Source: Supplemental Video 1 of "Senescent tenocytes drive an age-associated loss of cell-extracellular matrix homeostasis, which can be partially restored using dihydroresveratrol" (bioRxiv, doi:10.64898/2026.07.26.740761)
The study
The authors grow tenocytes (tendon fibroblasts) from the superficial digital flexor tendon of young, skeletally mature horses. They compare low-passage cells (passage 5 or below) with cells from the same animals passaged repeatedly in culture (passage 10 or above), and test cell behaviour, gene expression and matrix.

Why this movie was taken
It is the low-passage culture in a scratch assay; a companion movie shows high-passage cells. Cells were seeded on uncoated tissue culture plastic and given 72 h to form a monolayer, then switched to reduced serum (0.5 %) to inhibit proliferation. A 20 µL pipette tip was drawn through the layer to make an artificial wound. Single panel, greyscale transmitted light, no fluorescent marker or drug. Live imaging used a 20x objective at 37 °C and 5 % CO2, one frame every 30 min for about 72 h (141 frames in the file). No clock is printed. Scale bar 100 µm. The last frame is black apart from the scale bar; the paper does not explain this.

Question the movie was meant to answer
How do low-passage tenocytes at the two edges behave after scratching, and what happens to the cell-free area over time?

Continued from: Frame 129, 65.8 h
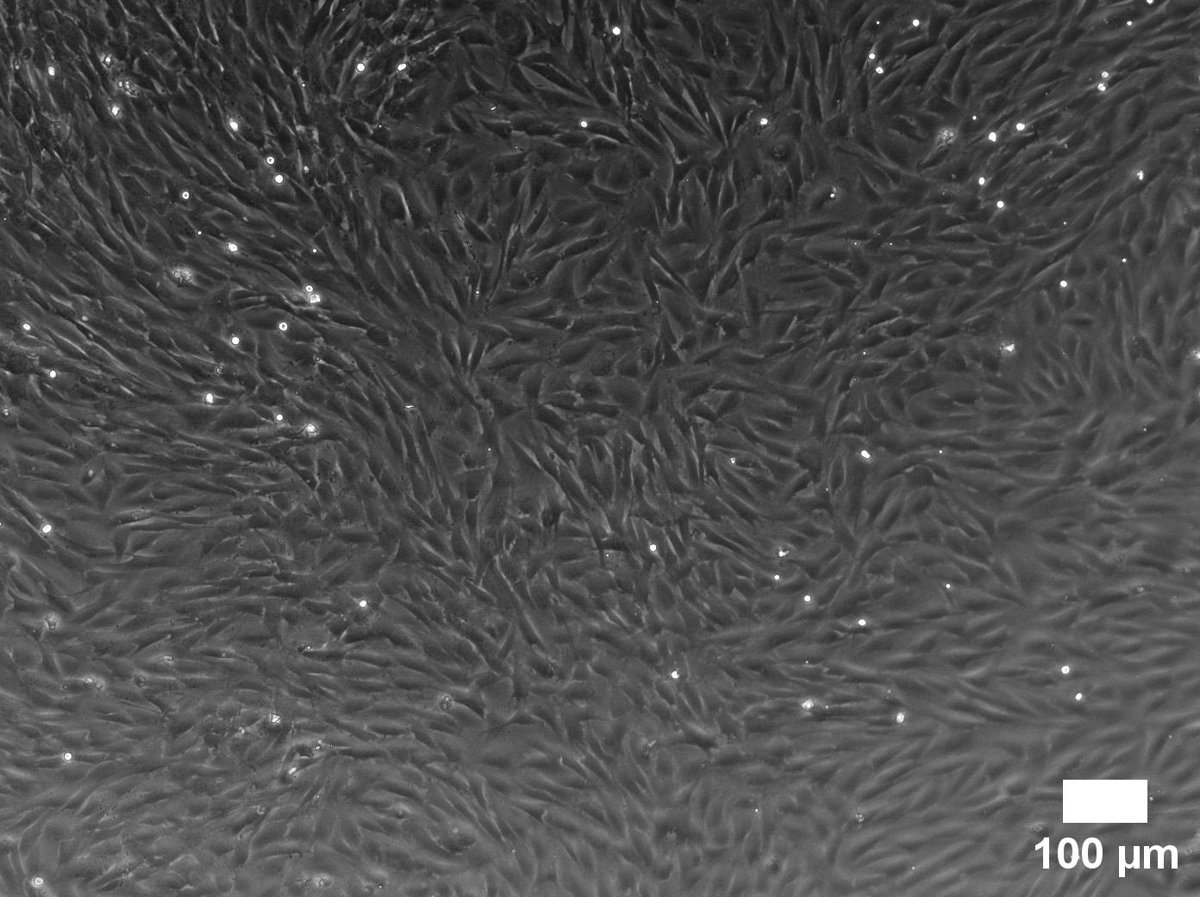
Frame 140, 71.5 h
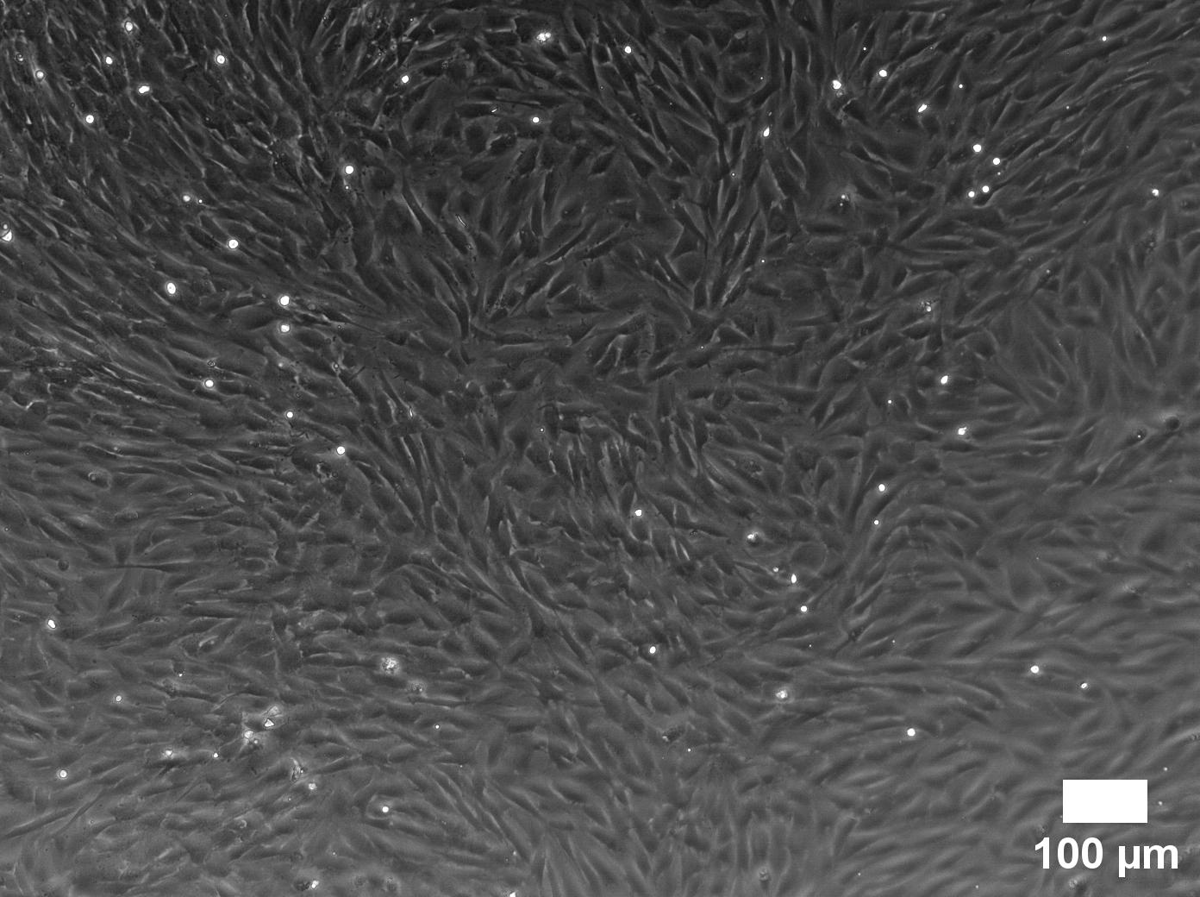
The low-passage tenocytes keep the wound closed while their streams lengthen and reorganise. The left sheet's stream now runs on into the former wound, and lower down it and a stream from the right curve around a middle patch that points differently. Higher up, cells fan from several directions toward one point. Local contact guidance can produce such domains, but nothing here imposes one shared axis, as aligned collagen probably does in tendon. Alignment therefore stays regional.

Cell turnover continues. In the lower former wound, a ragged, bright cell at 67.9 h and a rounded group at 68.9 h each vanish within about an hour, consistent with mitosis, though daughters cannot be followed. In the left sheet, a cell ragged at 65.8 h becomes compact and, despite dimming briefly at 69.4 h, remains so at 71.5 h, favouring death. No gap reopens, so neighbours probably cover any losses. Overall, migration, aided by some division, closed the wound well before the streams aligned.

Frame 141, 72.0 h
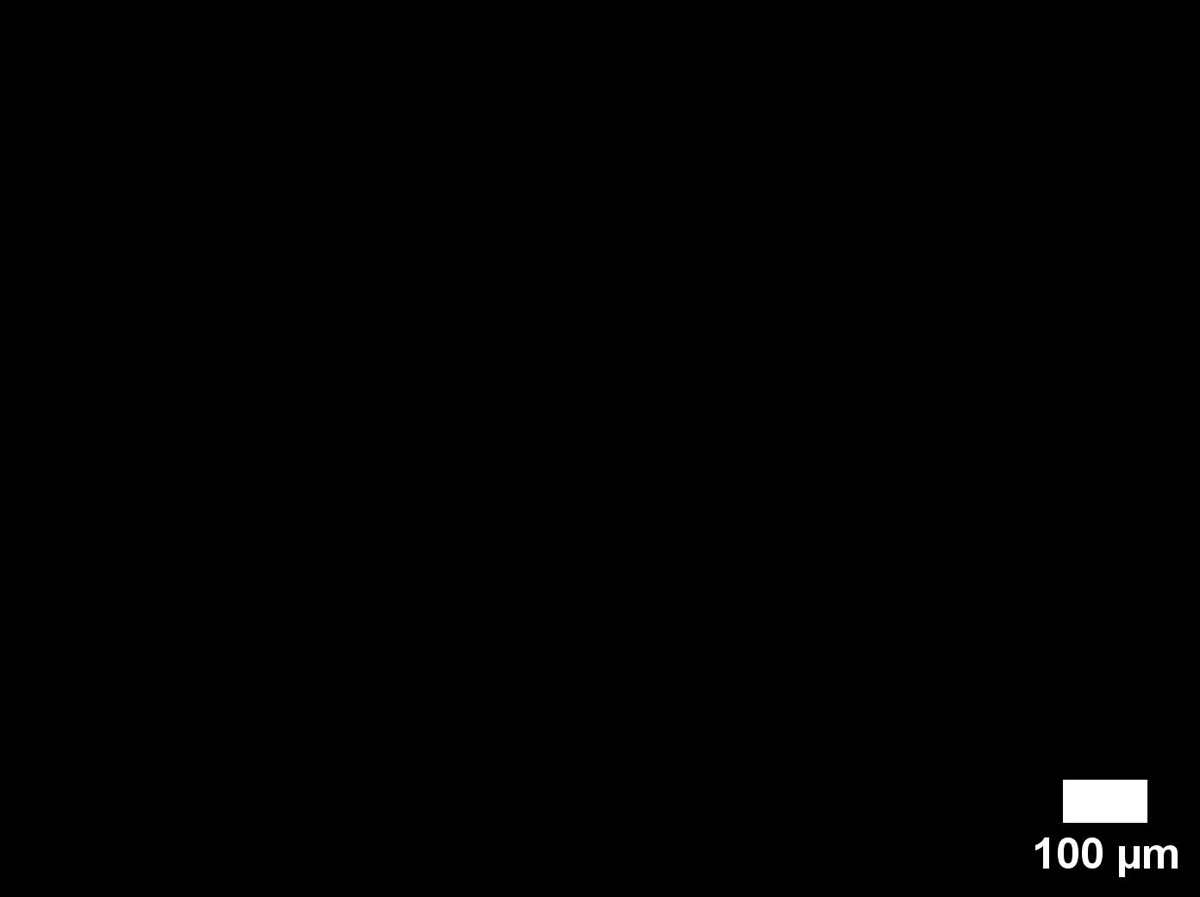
The tenocytes cannot be assessed at 72.0 h: the frame is blank apart from its scale bar, which points to missing image data rather than cell death or detachment. Whatever caused it, the last biological evidence is from 71.5 h, when tenocytes still covered the former wound in a continuous layer, with regional streams and scattered compact, bright bodies that are probably dying cells or debris.

The answer to the movie's question therefore stands: low-passage tenocytes from both edges closed the gap by about 52 h, mainly by loosely connected migration, with some probable division. Their relative shares remain unmeasured because daughters could rarely be followed, and this single field cannot show whether passage number matters. The cells whose fate was open at 71.5 h, including the compact one in the left sheet, stay unresolved.

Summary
Tenocytes crawl by actin-driven protrusion, integrin grip and rear contraction, holding neighbours only loosely. After scratching left a gap of roughly 0.9 mm, margin cells re-spread within 0.5 h, and both edges were advancing by 2.6 h. From about 4 h individual cells broke away, changed polarity and often rejoined, so closure ran as a loose network with scouts. Crowding eased from the edges inward. From about 11 h, rounding followed by paired cells suggested division near the front, adding to migration. Opposing cells first touched at the lower end at about 20–20.6 h, bridged the upper gap around 30 h, and left small pockets by 38 h. No clear opening remained by about 52 h. Cells then packed more tightly and lengthened their streams, erasing part of the old boundary by 65.8 h. At 71.5 h coverage held, but alignment was still regional. The 72.0 h frame carries no image data.

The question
The movie answers this clearly for the course of closure and partly for its cause. Low-passage tenocytes at both edges spread, advanced and shed scouts that kept or regained contact. The gap across its middle narrowed from about 0.9 mm at 0.0 h to roughly 650–700 µm at 7.2 h and about 300–350 µm at 19.0 h. Open area fell by about 10–25% over each interval of a few hours up to 19.0 h, then by nearly 60% from 19.0 to 26.2 h. It broke into pockets by 30.9 h, was nearly covered at 47.3 h, and had closed by about 52 h. Early advance, at 0.5–7.2 h, was mainly migration and spreading. The later share of division is unmeasured, because daughters were rarely traceable. One field cannot show variation between animals or any effect of passage.

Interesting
1. Edges lined by cells parallel to the wound tended to lag (left middle, 5.1–9.3 h; lower left, 30.9 h). Pre-existing alignment may restrain closure. Confidence is moderate, since local crowding also differs. Test: pattern monolayers parallel or perpendicular to the gap at matched density.

2. Freed cells often travelled along the wound rather than across it. Scratch marks or leftover matrix may guide them; specks on the bare plastic form faint rows along the wound at 0.0 h. Confidence is low. Test: compare a removable barrier with a scratch, stain residual collagen and fibronectin, and track single cells.

3. Probable divisions occurred near the margins despite 0.5 % serum, the clearest being two front cells at the left margin at 12.3–13.9 h and a mid-gap cell at 30.9–32.4 h, each replaced by two cells. Released crowding might permit cell-cycle entry. Confidence is high for occasional division, but low for the cause and for enrichment at edges. Test: FUCCI reporters or EdU against distance from the edge, with and without a cell-cycle inhibitor such as mitomycin C.

